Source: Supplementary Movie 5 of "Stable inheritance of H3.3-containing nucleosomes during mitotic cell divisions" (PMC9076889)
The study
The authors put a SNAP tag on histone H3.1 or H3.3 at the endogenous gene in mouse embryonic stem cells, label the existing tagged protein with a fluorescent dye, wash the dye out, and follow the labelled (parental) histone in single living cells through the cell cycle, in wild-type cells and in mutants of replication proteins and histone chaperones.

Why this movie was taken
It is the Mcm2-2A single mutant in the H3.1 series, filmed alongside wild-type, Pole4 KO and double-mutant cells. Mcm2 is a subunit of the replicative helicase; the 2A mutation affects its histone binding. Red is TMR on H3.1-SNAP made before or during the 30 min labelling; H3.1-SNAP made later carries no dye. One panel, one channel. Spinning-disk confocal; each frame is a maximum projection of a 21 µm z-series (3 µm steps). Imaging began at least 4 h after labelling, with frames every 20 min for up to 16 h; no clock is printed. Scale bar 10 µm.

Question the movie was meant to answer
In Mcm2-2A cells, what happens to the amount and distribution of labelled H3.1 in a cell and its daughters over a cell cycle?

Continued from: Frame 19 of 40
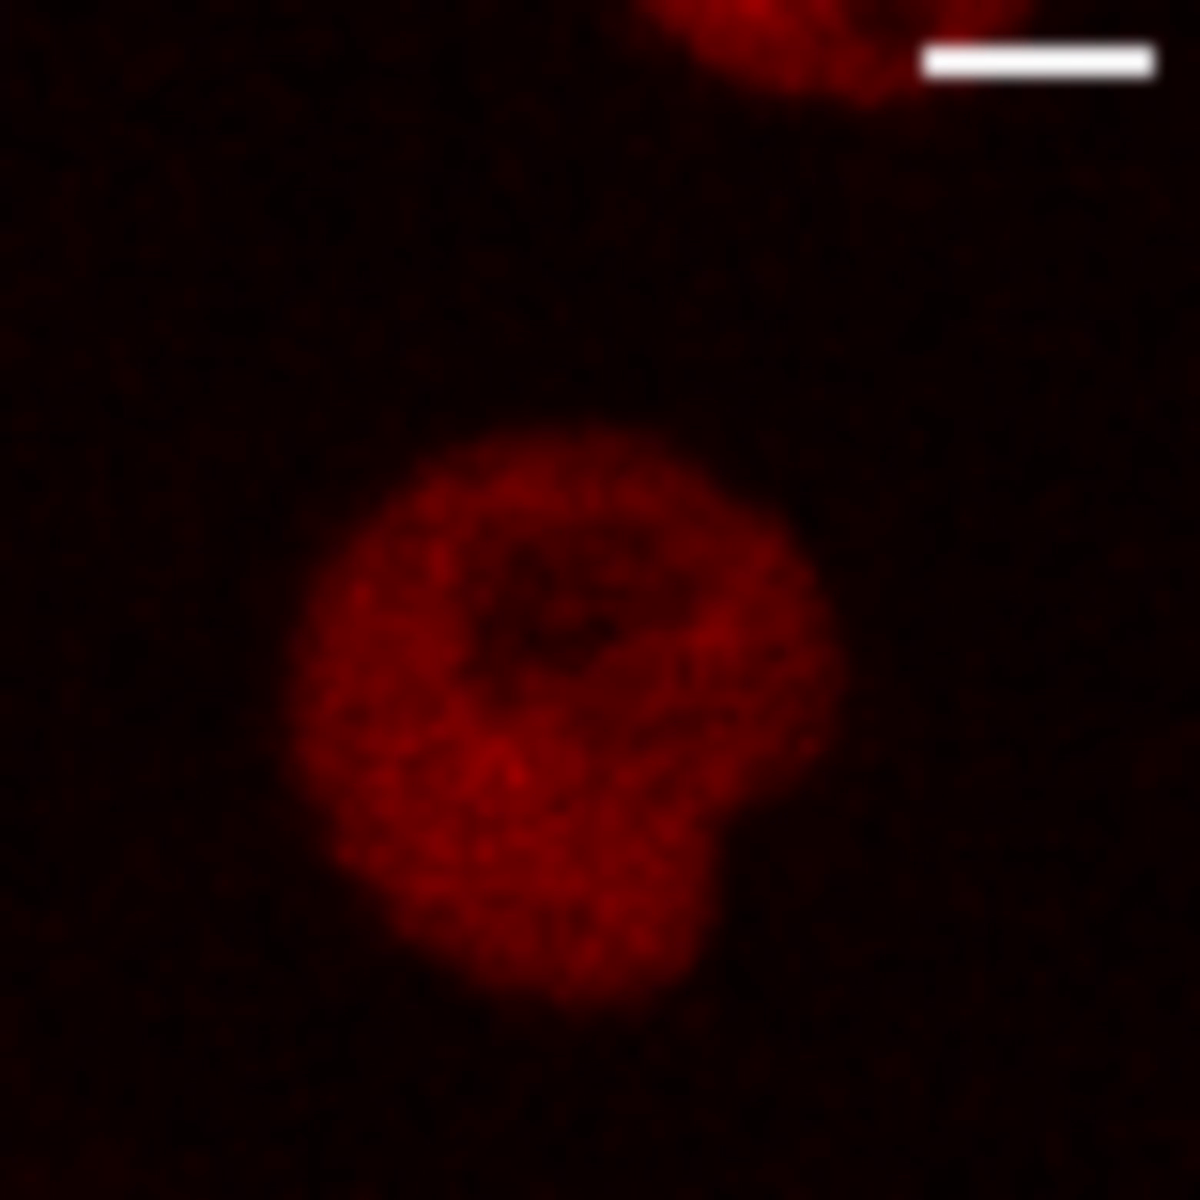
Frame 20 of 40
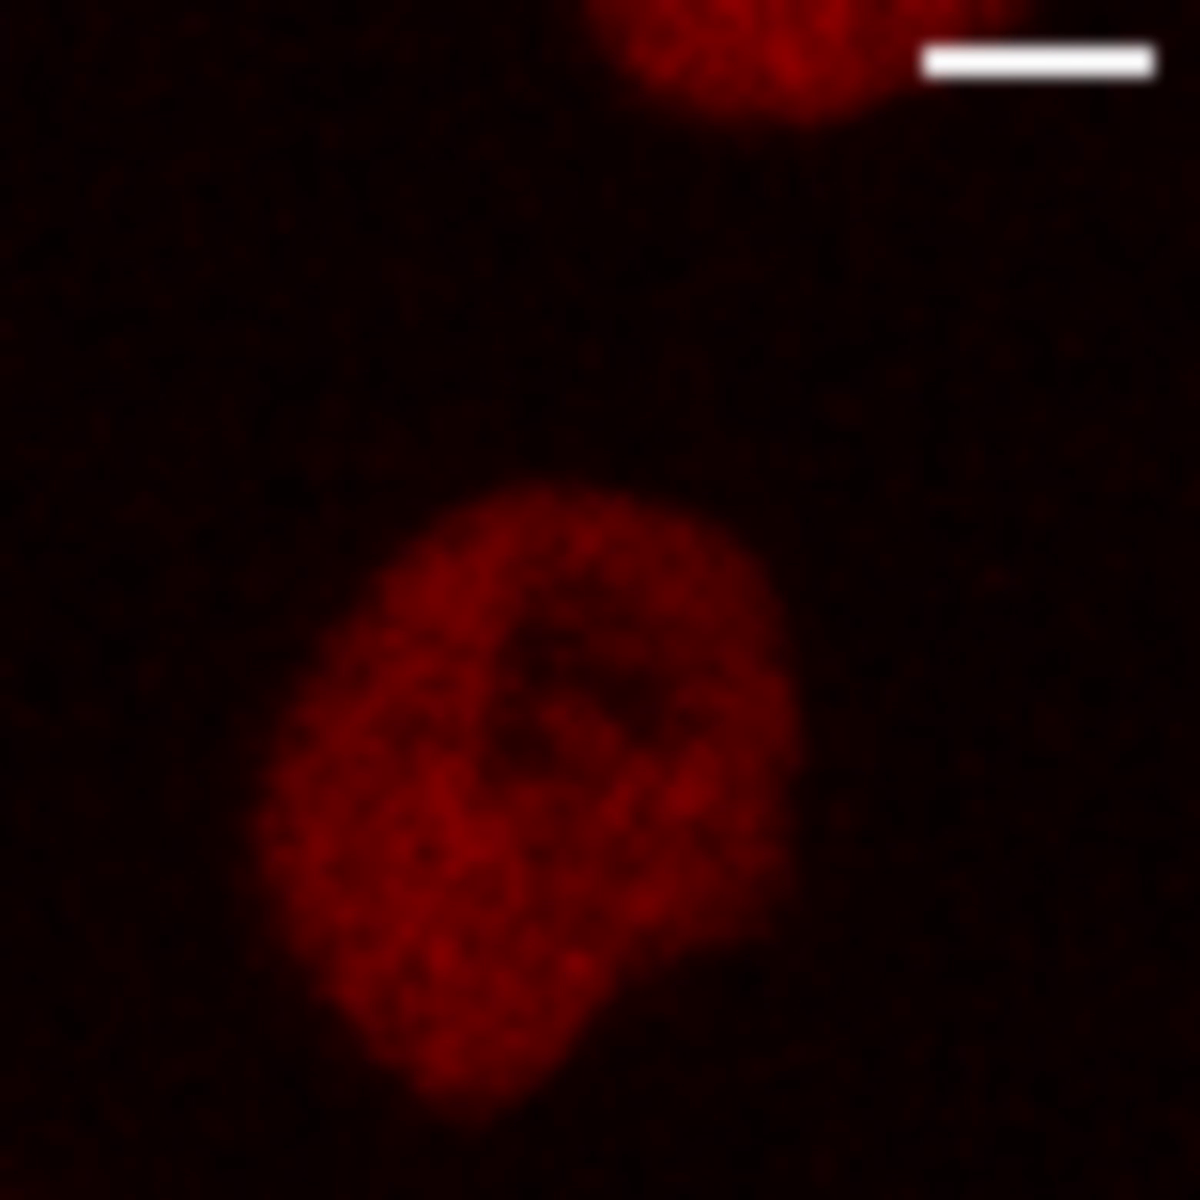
The nucleus turns about 20° within these 20 minutes while still holding its parental H3.1 in interphase chromatin. The notch, the lobe, the presumed nucleolus and the brighter patches flanking it all shift around the nuclear centre in the same sense by similar angles, which supports rotation of the nucleus or whole cell. The lobe also tapers to a blunter-sided cone and the notch becomes shallower, so the soft nucleus deforms as it turns, probably under cytoskeletal pull or pressure.

The nucleus moves roughly another 4 µm. The neighbour partly shares this movement, so drift may contribute, but the gap still widens slightly, consistent with the cells continuing to separate.

The faint TMR across the nucleolus is now a clearer tongue between two dark areas. It may be chromatin lying over or folded into one nucleolus, or separating two. No condensed chromosomes appear and the overall signal is similar, so there is no obvious loss of old H3.1.

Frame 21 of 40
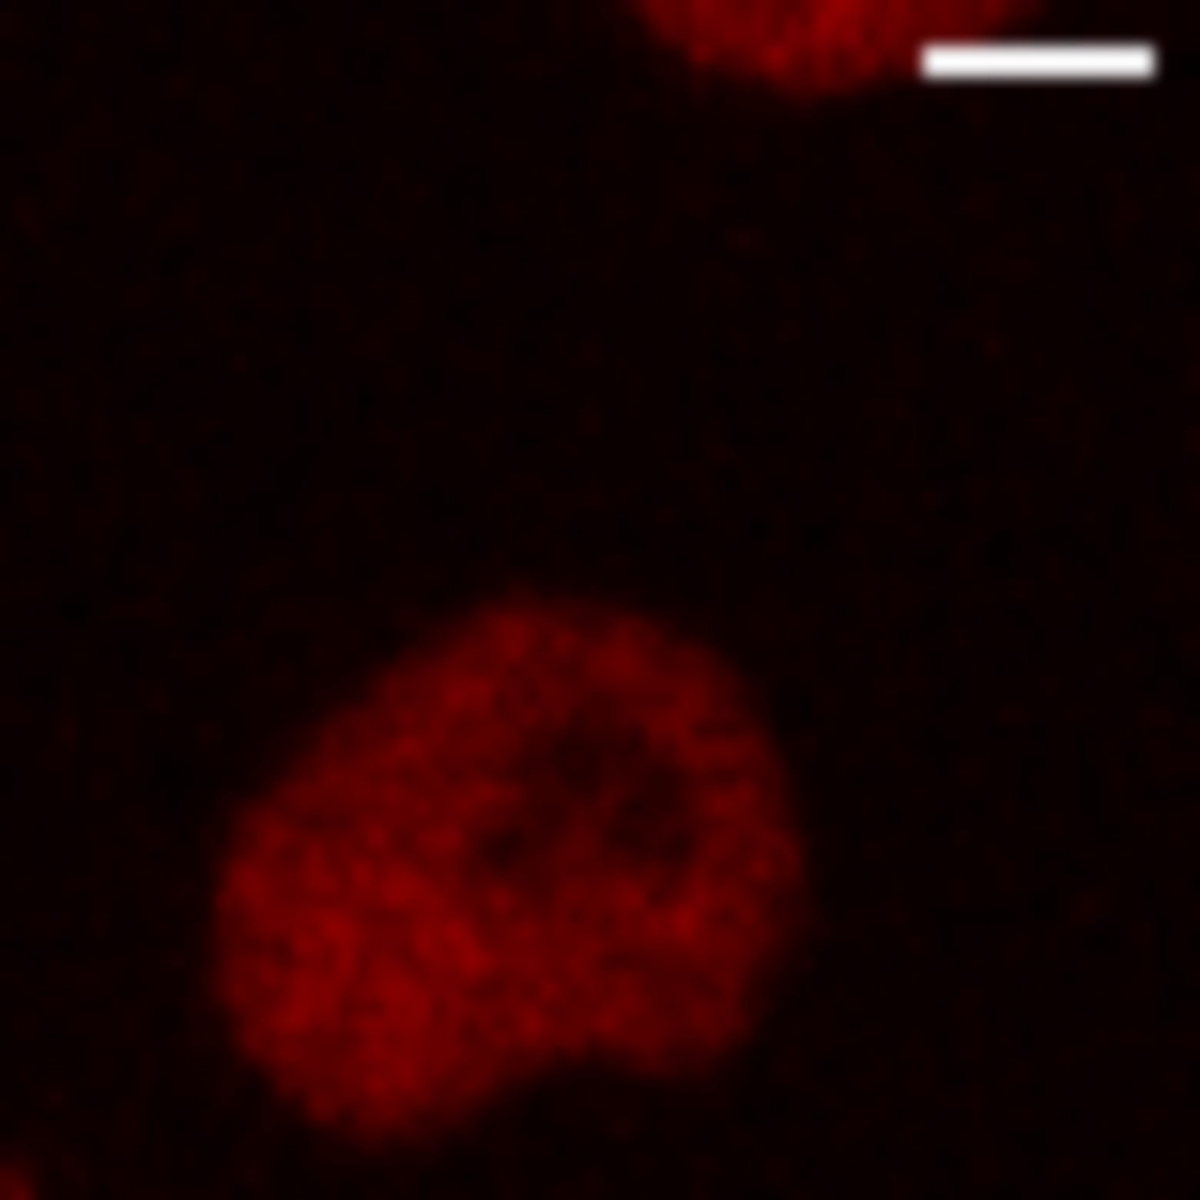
The cell keeps moving away from its neighbour while its nucleus turns and relaxes, still in interphase and still holding its parental H3.1. The nucleus moves about 4 µm further and the neighbour shifts slightly the opposite way, so the gap widens from about 15 to 21 µm. Stage drift cannot produce that, which strengthens the case for true separation, though the driver remains unlabelled. The edge of a third TMR-positive nucleus appears on the side the cell is moving toward.

The lobe, notch and nucleolar region turn another 10-20° in the same sense as before, so rotation has continued. The tapered lobe has drawn in and rounded, leaving a kidney-shaped nucleus. This reversible stretching fits a soft nucleus under changing cytoskeletal or external load.

The tongue of TMR between the dark nucleolar areas persists through the turn, so it is probably real chromatin within, between or over nucleoli. No chromosomes have condensed, and no clear loss of old H3.1 is visible.

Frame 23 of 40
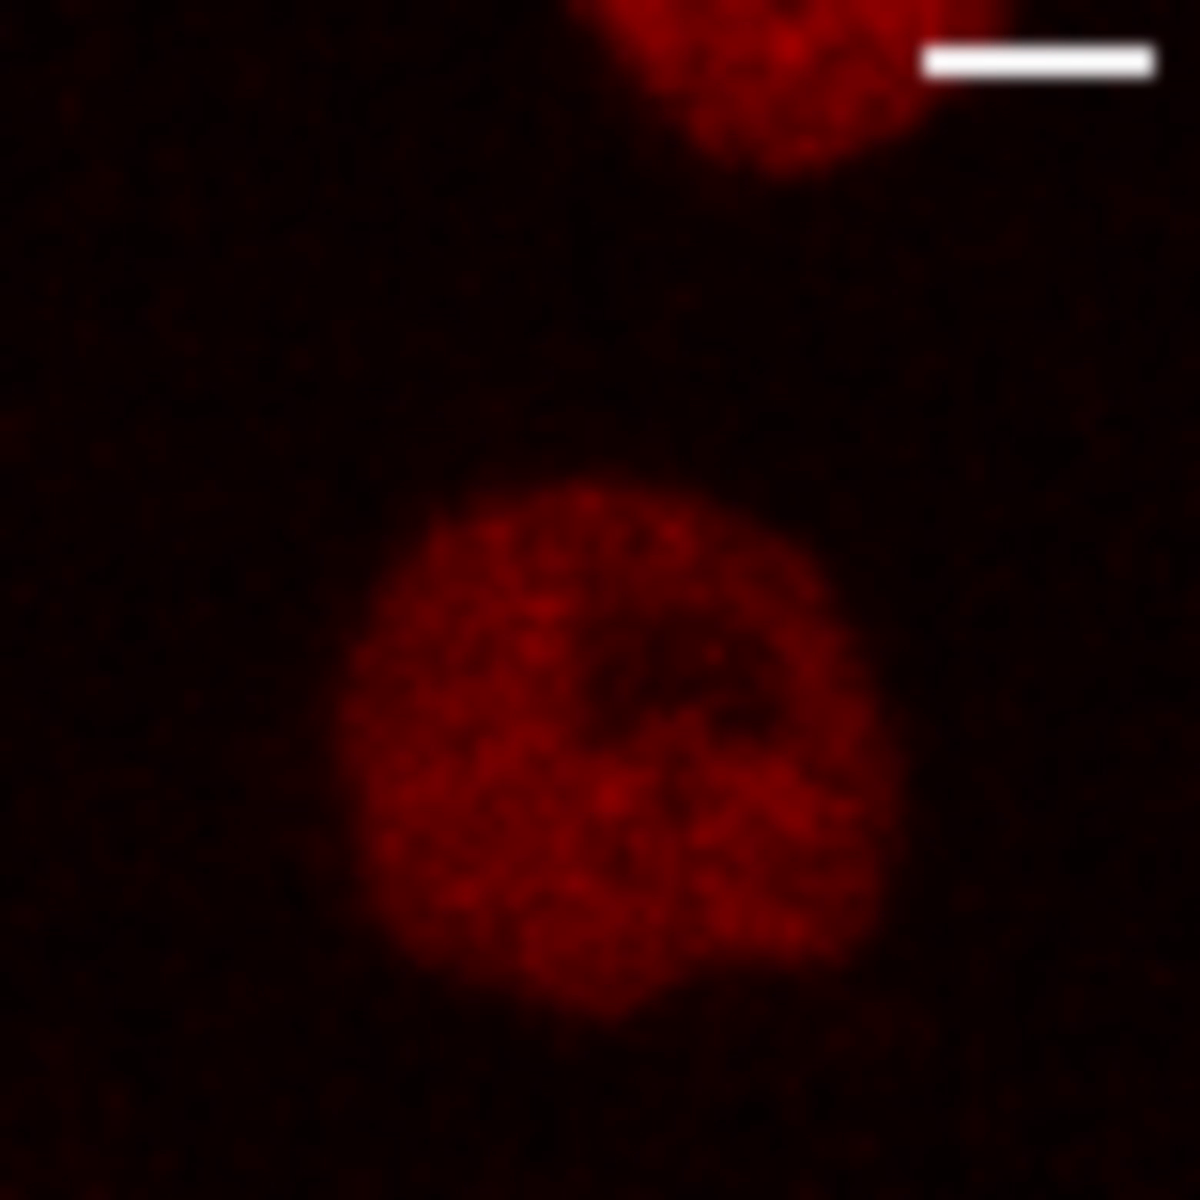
The cell has reversed direction and is moving back toward its neighbour, still in interphase and still holding its parental H3.1. Its nucleus travels about 7 µm in 40 minutes while the neighbour advances the opposite way, so the gap closes steadily from about 21 to 13 µm. This makes the earlier separation look like back-and-forth movement within the colony rather than lasting dispersal.

The nucleus also rounds up as its larger lobe draws in, turning the kidney shape into a nearly circular outline with a small remaining notch. The notch and nucleolar region keep roughly the same orientation, so the rotation has largely stopped and reshaping dominates, probably because the load on the soft nucleus has eased.

TMR now looks more even and slightly dimmer where that lobe was thickest, which redistribution of chromatin through depth can explain without histone loss. The rounding is not evidence of approaching mitosis: the nucleolar region persists and no chromosomes have condensed.

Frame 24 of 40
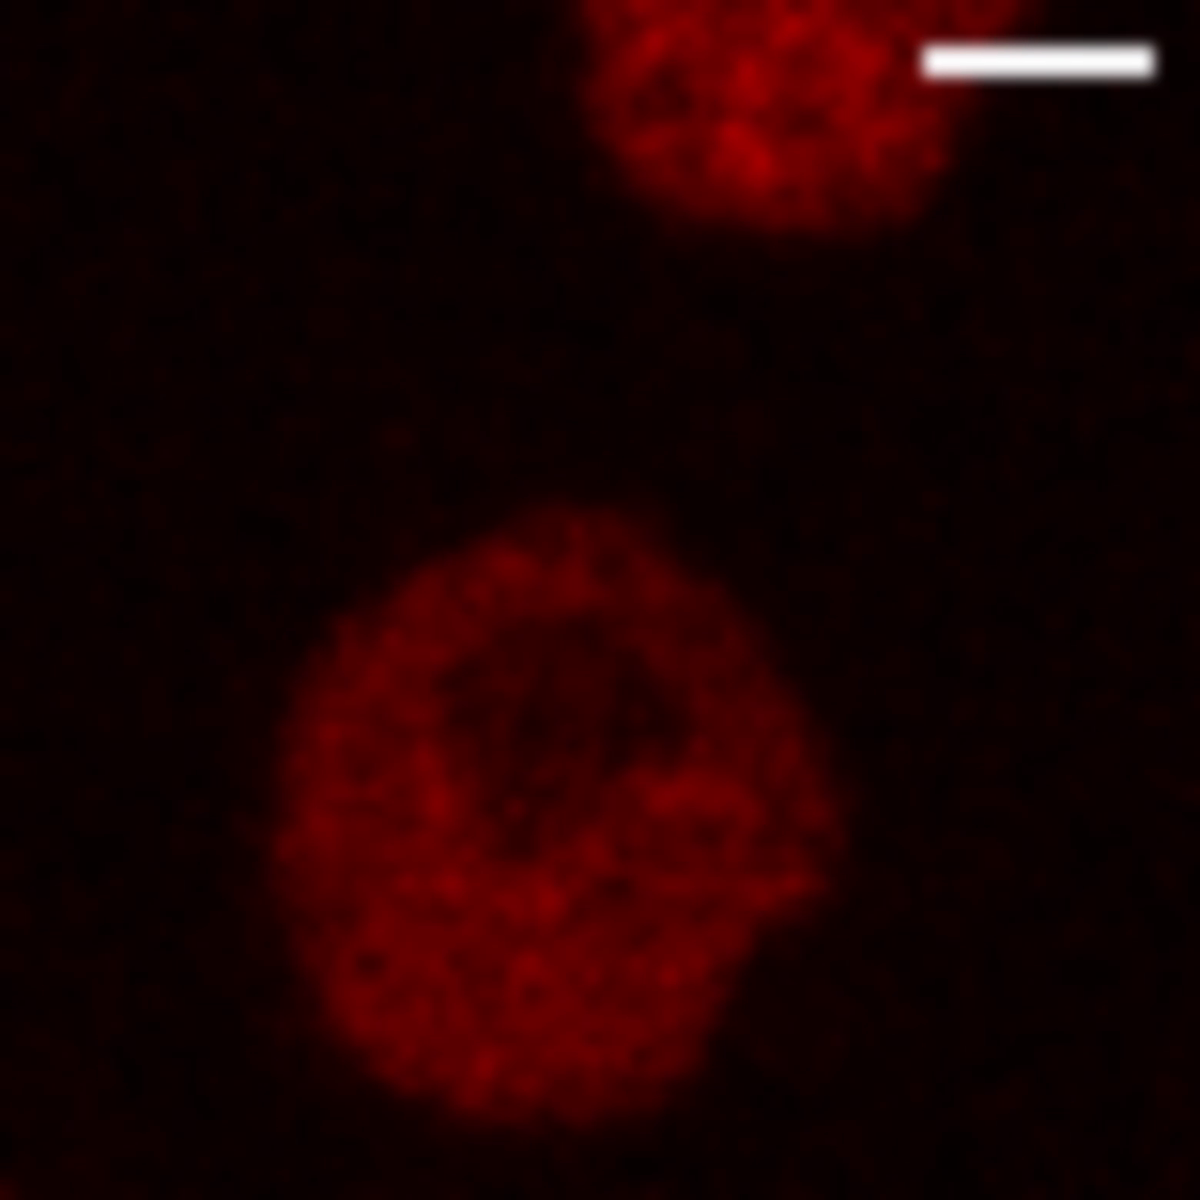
The nucleus, or the whole cell, has turned again while keeping its parental H3.1 in interphase chromatin. The notch and the nucleolar region move around the nuclear centre in the same sense by about 35-40° in 20 minutes, and the brighter patch beside the nucleolus follows. The pause in rotation noted before was therefore brief. Such intermittent turning fits changing cytoskeletal forces, though the movie cannot identify them.

The nucleus also lengthens to about 26 µm and moves roughly 4 µm. The neighbour shares part of this movement, so drift may contribute, and the gap narrows only slightly.

The nucleolar region now looks broader, with faint TMR across it instead of a distinct tongue. Nucleolar rearrangement could cause this, but so could tilt or flattening that leaves less labelled chromatin above and below it. TMR looks marginally dimmer over a larger projected area, so no loss of old H3.1 can be inferred. No chromosomes have condensed.

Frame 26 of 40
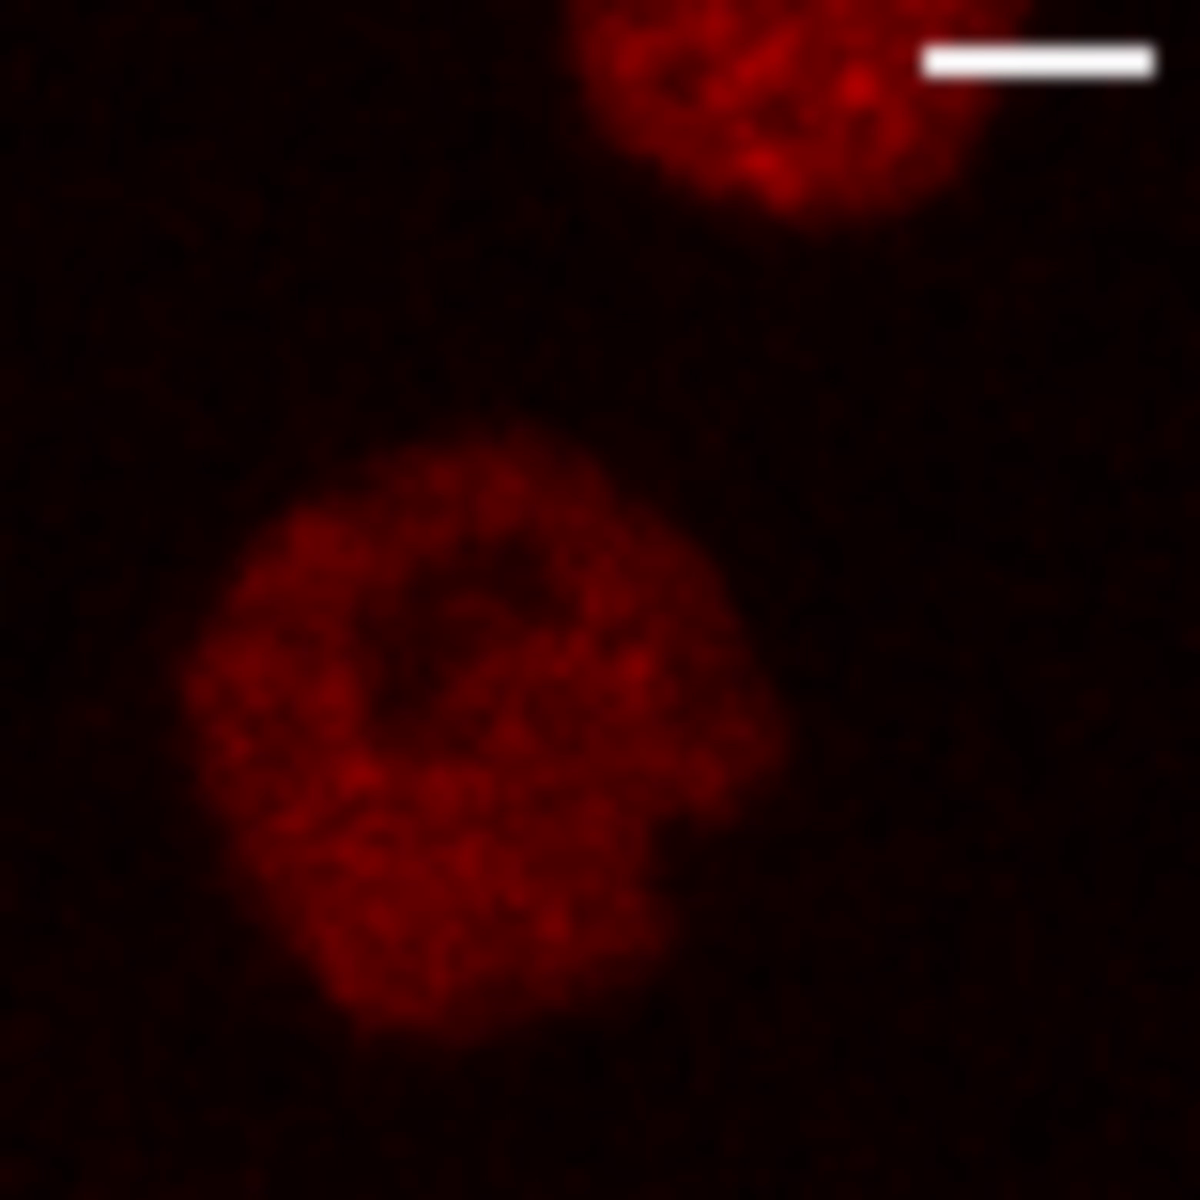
The nuclear envelope folds in again while the cell stays in interphase and keeps its parental H3.1. Over 40 minutes the shallow notch deepens into a sharp cleft between two lobes, at nearly the same angle around the nucleus, so rotation has largely paused and local deformation dominates. The nucleus barely moves at first, then shifts about 4-5 µm. The neighbour stays almost still, so this is the cell or its nucleus moving rather than drift. It travels partly sideways, and the gap stays near 12-13 µm.

The dark nucleolar region narrows to a crescent as TMR-marked chromatin fills its cleft-facing side. The infolding may push chromatin over or against the nucleolus, but nucleolar reshaping or tilt could look the same.

Overall TMR is similar, with no visible loss of old H3.1. The neighbour's chromatin looks patchier; that could be early condensation or just heterochromatin rearranging, since no separate chromosomes are visible in either nucleus.

